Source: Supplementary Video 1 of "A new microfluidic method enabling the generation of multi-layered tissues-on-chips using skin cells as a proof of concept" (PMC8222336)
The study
The authors build a vinyl-based microfluidic chip with two chambers separated by a porous membrane. Syringe pumps load a fibrin pregel containing human dermal fibroblasts into the upper chamber, flowing beneath a sacrificial layer of PBS; the pregel then sets to form the stromal (dermal) layer of a skin model. They test how cells fare after this loading procedure.

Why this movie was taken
It follows the fibroblasts in the set gel. The cells are primary human dermal fibroblasts expressing cytoplasmic GFP (green). No keratinocytes are described as present. It is a single-panel, single-channel time-lapse from a Leica DMi8 inverted fluorescence microscope with an incubator. Recording starts 24 h after loading and lasts 24 h; 61 frames, so about 24 min apart if evenly spaced (interval not stated). The frames have no clock or scale bar; the chamber is a straight channel 800 µm wide, but the pixel scale is not given.

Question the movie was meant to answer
How do the fibroblasts look and behave inside the hydrogel over this day of culture?

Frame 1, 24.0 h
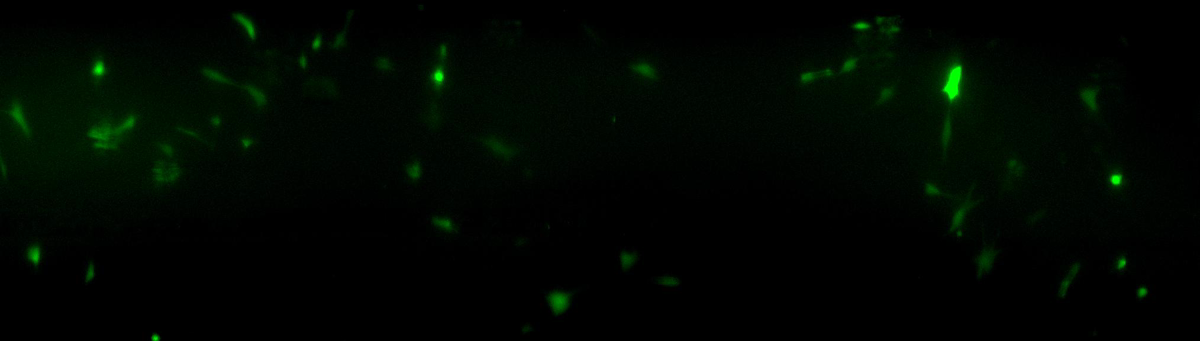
Human dermal fibroblasts are settling into a fibrin gel that stands in for dermis, one day after being pumped into the chip. Fibrin is a mesh of fine fibres. From other work, fibroblasts grip it through integrins such as αvβ3 and, via adsorbed fibronectin, α5β1, then use actomyosin to extend processes, pull on fibres and crawl, later replacing the fibrin with their own collagen. Loading exposes the suspended cells to shear and leaves them rounded, so regaining a polarised shape and moving would show that they came through it with working adhesion and cytoskeleton. The movie will test this over the next 24 h.

Many cells have already made that transition: spindle-shaped and triangular bodies lie scattered at low density, and in the close-up one cell extends several thin processes while another is drawn out into a long taper. A few remain compact and round, including a very bright one; these could be unspread, preparing to divide or dying, and one frame cannot tell. Cytoplasmic GFP fills each cell and marks a largely intact membrane, but its brightness varies with expression and cell thickness, so dim cells are not necessarily unhealthy. The blurred cells probably lie at other depths, as expected in a three-dimensional gel.

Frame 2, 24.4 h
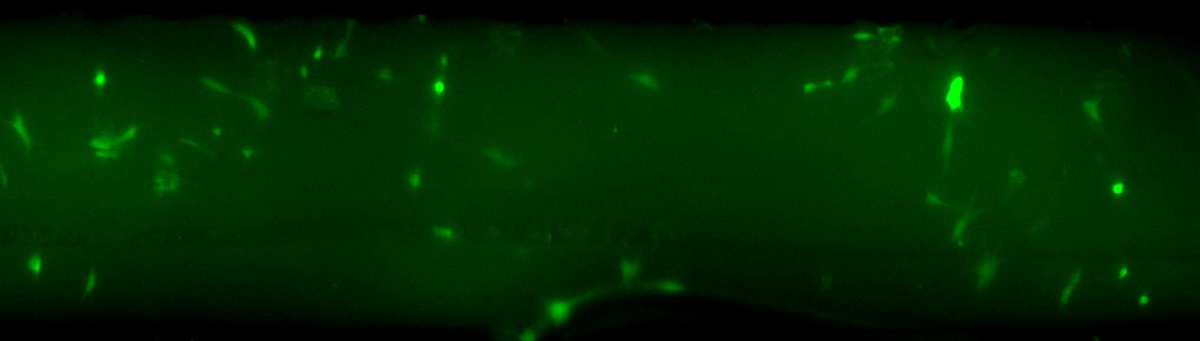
The fibroblasts mostly hold their positions and shapes over these 24 minutes, as expected for cells that must pull their way through a fibrin mesh. Nearly all have moved by the same small distance in the same direction, so the chip or stage shifted; this is not migration. Relative to its neighbours, the brightest cell stays put, but its side point has blunted and its lower end has broadened, probably a small protrusion drawing back.

The larger change is a glow filling the channel. Mass GFP leakage is unlikely, because the cells have not dimmed to match; fluorescent medium or a changed exposure is more plausible. The glow outlines the walls and reveals a dark, arched region at one wall with several fibroblasts along its rim. This may be a bubble or a place where gel has pulled away. Those cells kept their spacing, so the rim probably existed already; fibroblast contraction could have helped form it, but this interval does not show that.

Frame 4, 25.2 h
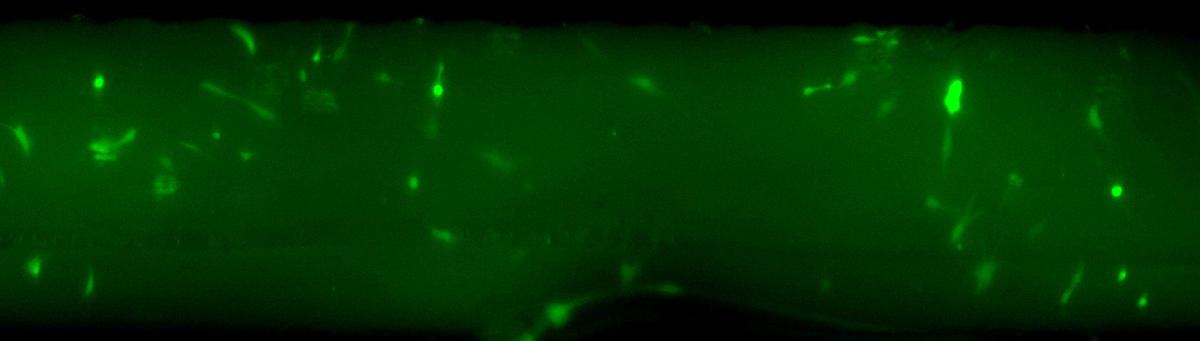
The fibroblasts are remodelling their shape faster than they travel. Near the left end, the long spindle-shaped cell slims at its thicker end as that end reaches farther into the gel. Toward the right, a triangular cell loses a side corner and becomes a narrow, curved spindle. These changes would fit actin-driven extension along fibrin fibres while actomyosin draws in unsupported edges, though the fibres and cytoskeleton are unseen.

The compact cell with a small swelling above it now shows a continuous process in that place, with the tip about as far from the body as before. The swelling was probably part of this process, with cytoplasm redistributing along it, so roundness alone does not mean this cell is inactive.

The remaining common displacement is still stage or chip drift. The rim cells keep their spacing, giving no sign that the gel edge is contracting; their fading is probably partly defocus. Other compact cells show neither clear spreading nor division.

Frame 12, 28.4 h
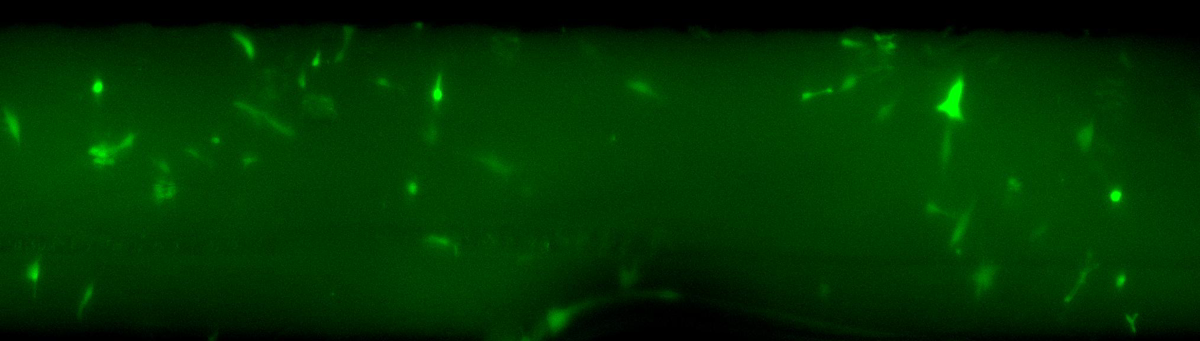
Some fibroblasts are now migrating through the gel, beyond the shape changes seen earlier. The long spindle-shaped cell near the left end advances steadily along its own axis, its rear gaining on its front so that it shortens: net travel with rear release. If the glow spans the 800 µm channel, it averages roughly 20 µm/h. The curved spindle near the right end puts out a side process, shifts its body that way and becomes a slower, compact triangle, fitting actin-driven protrusion followed by actomyosin pulling. Both outpace the small common drift.

The brightest cell barely travels. It extends a process from one corner, withdraws it, extends it again and is shortening it now, probably because its adhesions there do not hold.

A compact cell in the lower right stretches and then branches into a fork, so it was viable but unspread. The round cell above it stays round, its state unresolved. The rim of the dark arch still shows no clear contraction.

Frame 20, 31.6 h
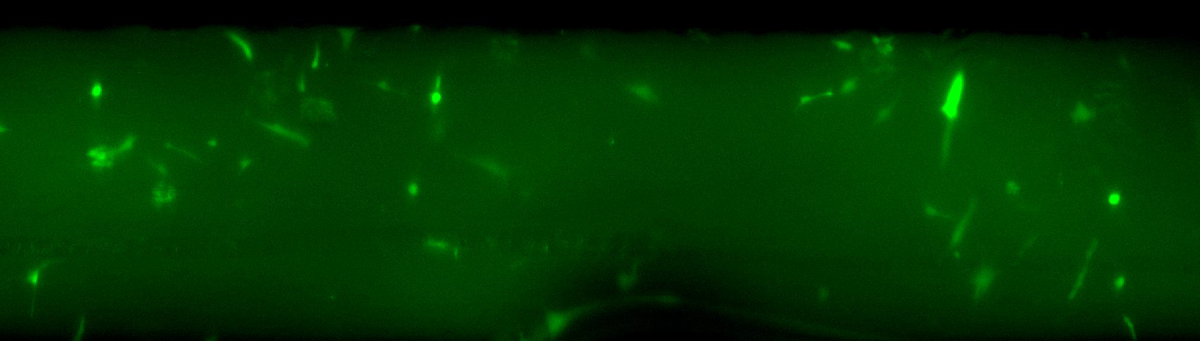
The fibroblasts' migration is now clear as a cycle. The compact triangular cell near the right end sends out a second process beside its existing horn, briefly forming a V. The new arm wins: the body moves into it, the old arm is lost, and the cell rounds up before broadening with new side points. Actin-driven protrusion, selective adhesion and actomyosin retraction would explain this order. Choosing between competing arms probably sets direction, perhaps where fibres resist pulling best.

The long spindle keeps its heading at a little under 20 µm/h on the same assumed scale, while a cell at the left edge crawls almost out of view and another nears the lower wall. At the upper wall on the right, a fibroblast touches a stationary group at 29.2 h, then backs roughly 55 µm away by 30.8 h. The brightest cell again extends its side process and draws most of it in, ending as a smoother spindle with little travel. The forked cell also loses its branch and becomes slender.

The isolated round cell neither spreads nor divides, so dormancy or death remains possible. The arch rim has slipped about 10 µm toward its own wall since 24.4 h, the opposite of gel being pulled off that wall; a shrinking bubble or relaxing gel could do this.

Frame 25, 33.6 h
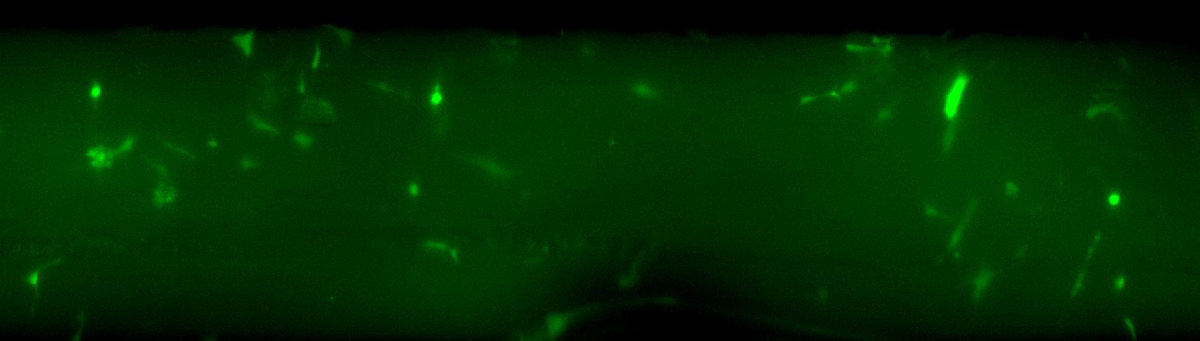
The migrating spindle near the left end resolves abruptly into two bodies between 32.8 and 33.2 h, and they are still separate at 33.6 h. At 32.8 h two thick halves are already joined by a thin middle; the leading half then becomes compact while the trailing half stays tapered. Two fibroblasts in line on one path would explain this, and so would one cell with a middle too thin or out of focus to see. Division is less likely, because the spindle never rounded up as a whole first.

Elsewhere the protrude-and-pull cycle continues. The compact cell near the right end stretches along its new heading into a curved arc, its body advancing about 25-30 µm/h on the same assumed scale. Near the upper wall, a short spindle spreads into a triangle, probably by gaining adhesions there. Farther right, the wall cell that left its group after 29.2 h lengthens a process and meets or overlaps that group again; true contact is unproven without depth.

The brightest cell finishes absorbing its side corner without travelling. The round cell is unchanged and the arch rim nearly so.

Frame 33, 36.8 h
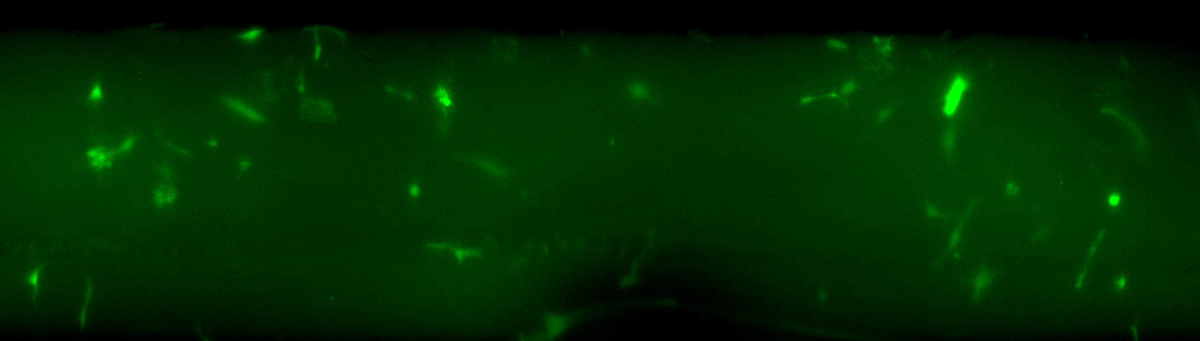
The two bodies seen at 33.6 h rejoin and turn back. They reach toward each other by 34.0 h and form one continuous spindle by 34.4 h; the former front end then pulls in quickly, and the spindle retraces its path toward the upper wall, its centre moving about 25 µm/h on the assumed scale. Failure of adhesions at the old front under actomyosin tension would allow this reversal. Two fibroblasts sharing a path, or one cell whose thin middle was lost from view, remain possible; a completed division would not be expected to undo itself.

Reversal is not unique to them: near the lower left wall, a fibroblast that had almost left view crawls back in. Near the right end, the curved cell stretches into a longer, thinner arc as its tip advances. By the upper wall, one fibroblast flattens along the boundary, and farther right another parts from its group, so any contact was temporary. A cell above the arch rim extends a process into the gel. The bright compact cell left of centre turns irregular, perhaps spreading or blebbing. The round cell stays compact, while the rim slips a further 5-8 µm toward its wall.

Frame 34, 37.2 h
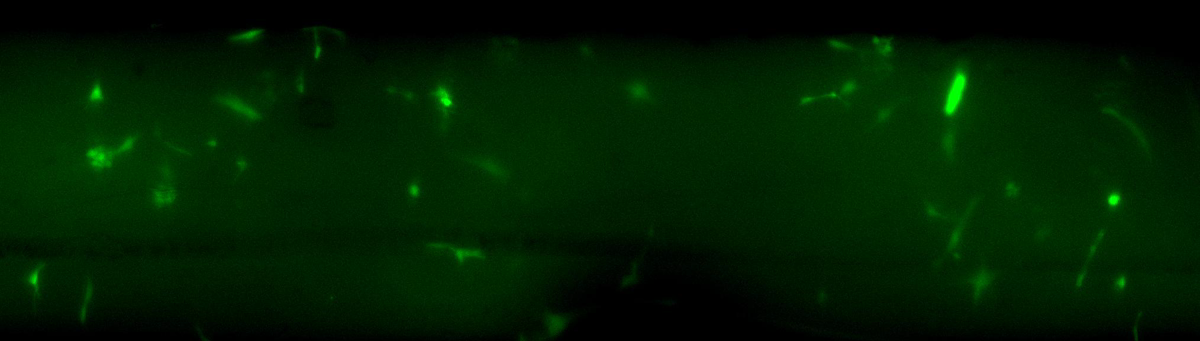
The fibroblasts change little over these 24 minutes; the largest change lies in their surroundings. Below the upper wall, a straight-edged patch turns from brighter than its surroundings to darker while keeping its footprint. A dying cell leaking GFP would fade only to the background level, so this is probably not a cell but a bubble, flake or chip feature that now excludes or blocks the glow. A dark band along the lower left appears and the arch's bright rim fades in the same interval, so the medium, illumination or focus probably changed across the channel. Nearby cells hold their spacing and brightness, giving no sign of gel tearing or contraction.

The shape cycle continues modestly. The brightest cell smooths its blunt corners into a spindle without travelling, probably as cortical actomyosin pulls in unsupported edges. The curved cell near the right end reaches slightly farther along its heading, and the fibroblast at the upper wall draws out along that boundary. The isolated round cell remains round.

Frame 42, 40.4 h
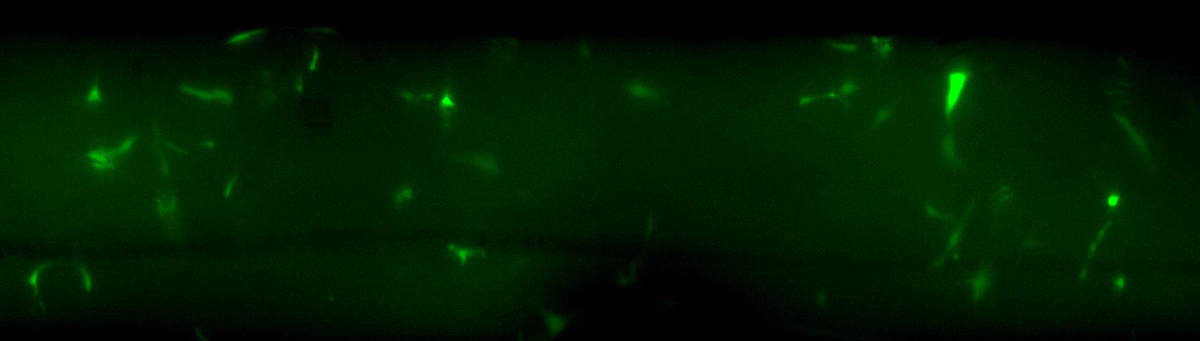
The fibroblasts now show the crawl cycle at single-cell resolution. In the left part of the gel, a small compact cell sends out a thin process by 38.4 h, shifts its bulk to the far end by 39.2 h, then pulls in its rear, travelling about 20 µm/h on the assumed scale. The nearby migrating spindle shortens to its most compact at 39.2 h, then extends again, bending to run more nearly parallel to the wall. Its doubled outline at 39.6-40.0 h suggests two overlapping fibroblasts, so its lengthening cannot safely be read as one cell's cycle.

At the upper wall on the right, a fibroblast rejoins its stationary group by 38.4 h and has pulled away again by 40.4 h. Near the lower left wall, two cells extend curved processes toward each other by 40.0 h, perhaps guided by shared or tensed fibrin; contact is not visible. The bright irregular cell left of centre becomes a smooth triangle, favouring spreading over blebbing. Below it, a compact cell begins to widen and move, while another loses its long arm. The brightest cell keeps changing shape with little net travel. The round cell stays compact, but the tip of a slender neighbour has advanced to within about 35 µm of it.

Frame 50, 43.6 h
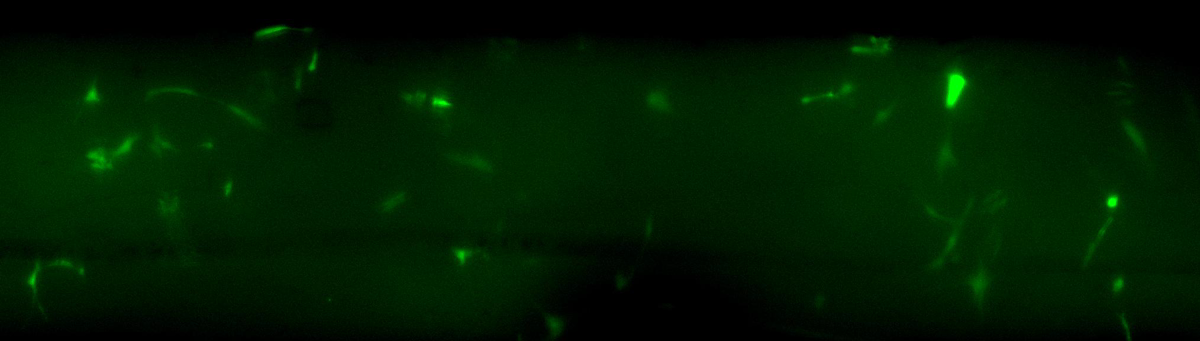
Two fibroblasts appear to slide apart where there had seemed to be one. In the upper left, the spindle's opposite tips separate at roughly 25 µm/h each on the assumed scale, forming a long arc; a pinch at its middle from 42.0 h thins to a thread between two thick bodies. Two overlapping cells crawling in opposite directions fit this and the earlier doubled outline; one cell held and stretched from both ends remains possible while the thread persists.

The fibroblast along the upper left wall shifts its whole body along that boundary at a similar rate. Farther right, the wall cell lingers about 60 µm from its usual contact position, then regains its group by 43.2 h. Earlier visits began near 29.2, 33.6 and 38.4 h, so it is shuttling every four to five hours. In the lower left, the facing processes meet or overlap by 42.0 h, and the right-hand cell then moves its bulk along the bridge toward its partner, leaving a small bright end behind, probably still held by rear adhesions.

The brightest cell narrows, briefly spikes at its upper end at 43.2 h, then shortens into a broad wedge without net travel. The round cell stays compact as its slender neighbour's tip nears it.

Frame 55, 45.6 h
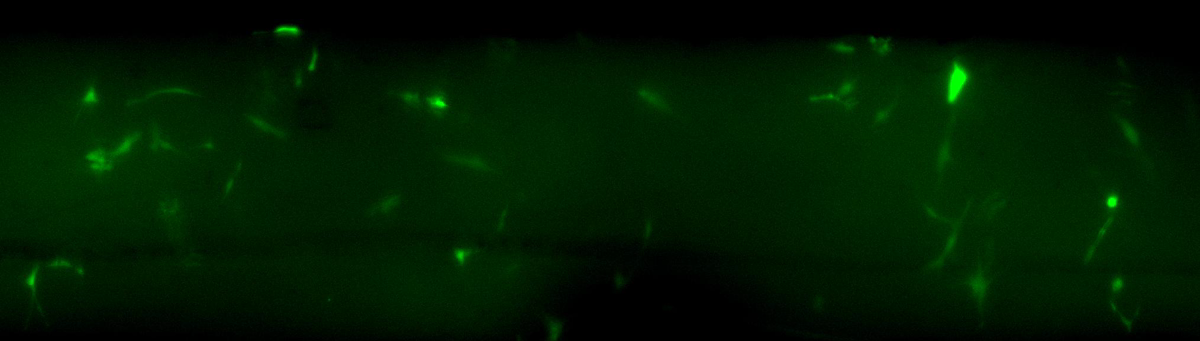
The upper-left pair parts. The thread between the bodies is gone by about 44.0-44.4 h, and they then extend and crawl in opposite directions while the gap widens by roughly 45 µm by 45.6 h on the assumed scale. Two fibroblasts that had shared a path would do this; corneal fibroblasts in fibrin lay fibronectin tracks that other cells follow (PMC7552779). Division is less likely, as neither rounded up, though a link too thin to see cannot be excluded.

At the upper wall on the right, a fibroblast abruptly pulls in the end touching its group after 44.0 h, then crawls away, so contact was again temporary. Below it, a thin cell grows a faint fan at one end from 44.8 h while its opposite tip draws in, probably reversing polarity. At the upper left wall, another shifts its body into its leading process. In the lower left, the bright end left behind by the right-hand cell is separating from its body.

The brightest cell extends a spike at 44.0 h, loses it, and extends another by 45.2 h; both its ends also shift about 20 µm toward the upper wall, so some adhesions there hold. Two compact cells, left and centre, elongate. The round cell stays compact, but its slender neighbour's tip now reaches or overlaps it.

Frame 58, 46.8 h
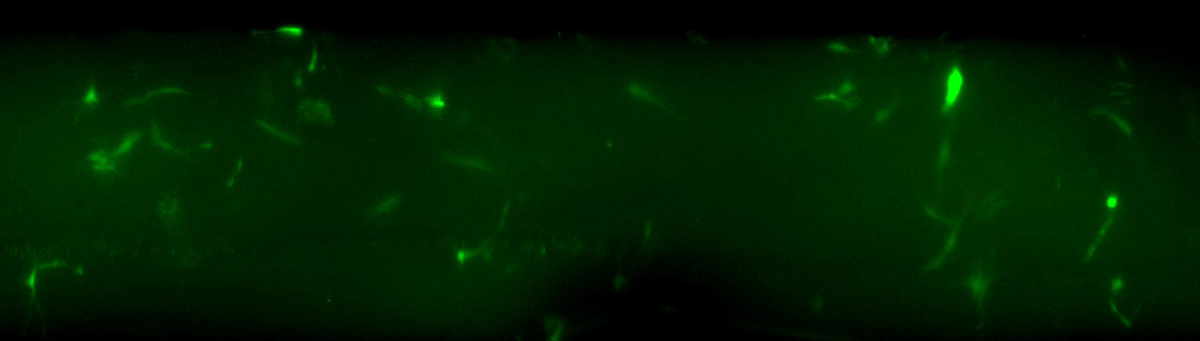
The fibroblasts are still protruding first and moving their bulk second, and one now reverses. Near the right end, the former rear of a spindle pushes a process toward the upper wall and the channel's left end by 46.0 h, and the cell becomes a curved arc by 46.8 h as its body follows at about 35 µm/h on the assumed scale and its old front fades. New adhesion at one end with actomyosin release at the other would turn the cell round. Left of centre, one cell extends a process away from its bright neighbour, and the mid-channel spindle slides along its own axis at nearly 30 µm/h.

In the lower left, the bright end left behind by the right-hand cell now stands apart from its body; it may be shed cytoplasm from a rear that never released, or still be joined by a thread too thin to see.

The brightest cell draws in its side corner by 46.0 h, sends out small points at both ends by 46.4 h, then loses the upper one as its body starts back from the wall. The round cell stays compact with its neighbour's tip against or over it.

The straight-edged patch brightens again between 46.4 and 46.8 h, just as the dark lower band fades. This reversal with an unchanged footprint strengthens the case for a chip feature or debris under changing illumination.

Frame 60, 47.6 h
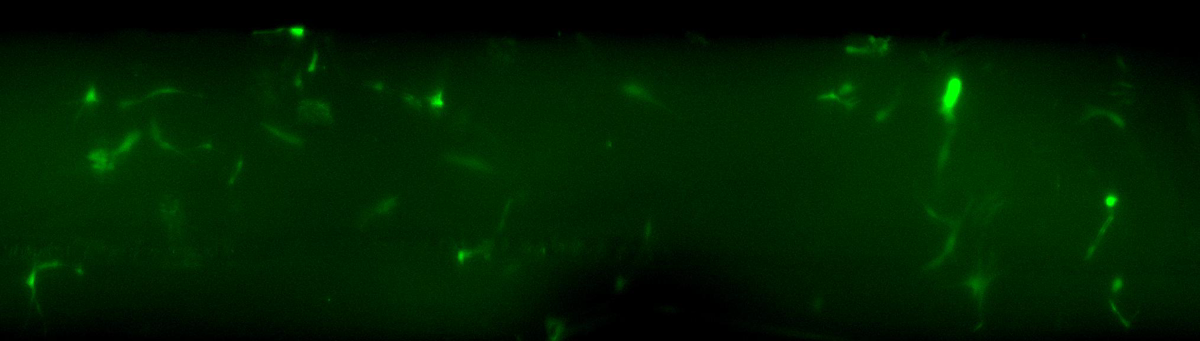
The fibroblast at the upper right wall has reversed and crawled back to the group it left after 44.0 h, its return again coming four to five hours after the last. Its rear draws in about 25 µm by 47.2 h on the assumed scale, leaving a blunt, upturned end, then gains about 15 µm more as its front reaches the stationary group by 47.6 h. That fast-then-slow rear fits sudden adhesion release under actomyosin tension. Retreat after contact could be contact inhibition of locomotion, known in fibroblasts (PMC4761371), and a short guiding track could turn it round; contact or overlap remains unresolved.

At the upper left wall, a cell gathers its bulk at its leading end by 47.2 h while its thin tail stays anchored: the step before rear release. Left of centre, a process thins in the middle as its tip becomes a separate spot, so cytoplasm may be redistributing along it, though a second cell is possible.

The brightest cell loses its upper point by 47.2 h and extends a broader lower process toward a dim neighbour. Both its ends move that way by about 25 µm in 0.8 h, so it does travel in short bursts. The round cell stays compact, now linked to its slender neighbour by a faint bridge of signal.

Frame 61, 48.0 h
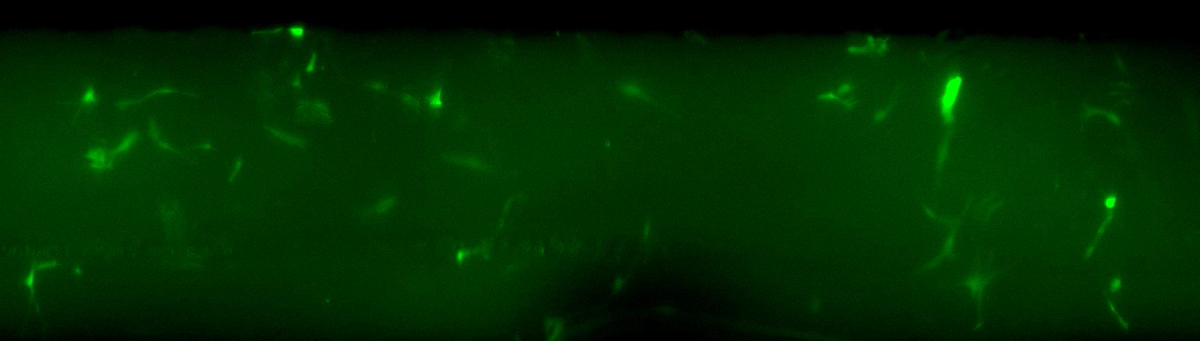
The fibroblasts are still polarising and pulling 48 h after loading. Near the right end, the arched cell broadens its leading end into a fan with a new downward point, while its opposite tip draws in by roughly 10 µm on the assumed scale. Actin-driven protrusion at the fan, with rear adhesions releasing under actomyosin tension, would explain both, though the faint fan is partly helped by a brighter background.

The brightest cell regains an upper corner and keeps its lower process, pausing after its move away from the upper wall. The round cell turns slightly angular, with a neck of signal where the slender neighbour's tip meets it: contact or overlap, not clear spreading. Other cells largely hold position, including the wall cell in renewed contact or overlap at the upper right.

Over the day, many fibroblasts spread, migrated and reversed, so adhesion and contractility survived loading in them. I saw no clear division or mass death. The arch rim, bright again, now lies about 40 µm closer to its wall than at 24.4 h, so the gel edge there did not contract inward; a shrinking bubble or relaxing gel is more likely. Proliferation and matrix production remain untested here.

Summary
Dermal fibroblasts in this fibrin gel crawl by protruding, selectively holding, and pulling, and they often turn back. Actin-driven protrusion, integrin adhesion to fibrin and actomyosin-powered rear release probably drive the cycle, though only GFP-filled cell shape was seen. At 24.0 h many cells were already spindle-shaped or triangular, while others were compact. By 28.4 h some were migrating, and later bursts reached roughly 20-35 µm/h if the glow spans the 800 µm channel.

From 28.4 to 33.6 h a cell near the right end chose between competing arms, became a long arc by 37.2 h, then reversed after about 45 h and retraced its path. A fibroblast at the upper right wall shuttled about 60 µm to and from a stationary group, arriving near 25.2, 29.2, 33.6, 38.4, 43.2 and 47.6 h.

The spindle that split at 33.6 h, rejoined by 34.4 h and parted again by about 44 h was probably two fibroblasts sharing a path. At the lower left, two cells' processes met by 42.0 h and one cell crawled along the bridge, leaving a bright fragment behind. The dark arch's rim slid about 40 µm toward its wall over the day.

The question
The movie answers partly. It shows clearly that many fibroblasts are elongated, branched or triangular and stay dynamic throughout: they spread, extend and withdraw processes, migrate and reverse. The 24.0, 28.4, 37.2, 45.6 and 48.0 h frames show the lasting shape changes; the intervening frames showed the crawl cycle, especially 28.4-31.6 and 37.2-40.4 h.

Behaviour is mixed. The brightest cell creeps to and fro with only about 25 µm net displacement, and the round cell stays compact. I saw no clear division, mass death or inward contraction of the gel edge; the rim's slide is better explained by a shrinking bubble or relaxing gel. Viability cannot be quantified without a death marker, and dead cells that lost GFP would be missed. Without unloaded controls or the first 24 h, loading effects remain untested, as does matrix production.

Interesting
The upper right wall cell returns to its group every four to five hours. Contact inhibition of locomotion, known in fibroblasts (PMC4761371), could drive each retreat; cells on short one-dimensional lanes also turn quasi-periodically at the ends (PMC11062138). The rhythm is clear in this one cell, its cause a guess. Tracking many wall cells, with and without a neighbour removed by laser, would separate these.

Fibroblasts meet and share paths: the upper-left pair, the lower-left pair, and a slender cell that advanced about 10 µm/h over much of the day until its tip reached the round cell near 44 h. Corneal fibroblasts in fibrin lay fibronectin tracks that others follow (PMC7552779), so tracks or tensed fibrin could guide them here. The approaches are fairly sure; true contact and guidance are not. Confocal imaging with labelled fibrin and fibronectin, compared with randomised tracks and myosin inhibition, would test this.

The brightest fibroblast protrudes repeatedly but moves only in short reversing excursions of 20-40 µm. Its adhesions may be too weak at new tips or too strong elsewhere; heavy GFP expression is an alternative. The behaviour is clear, its cause a guess. Imaging labelled paxillin and actin, and correlating GFP level with speed across many cells, would help.

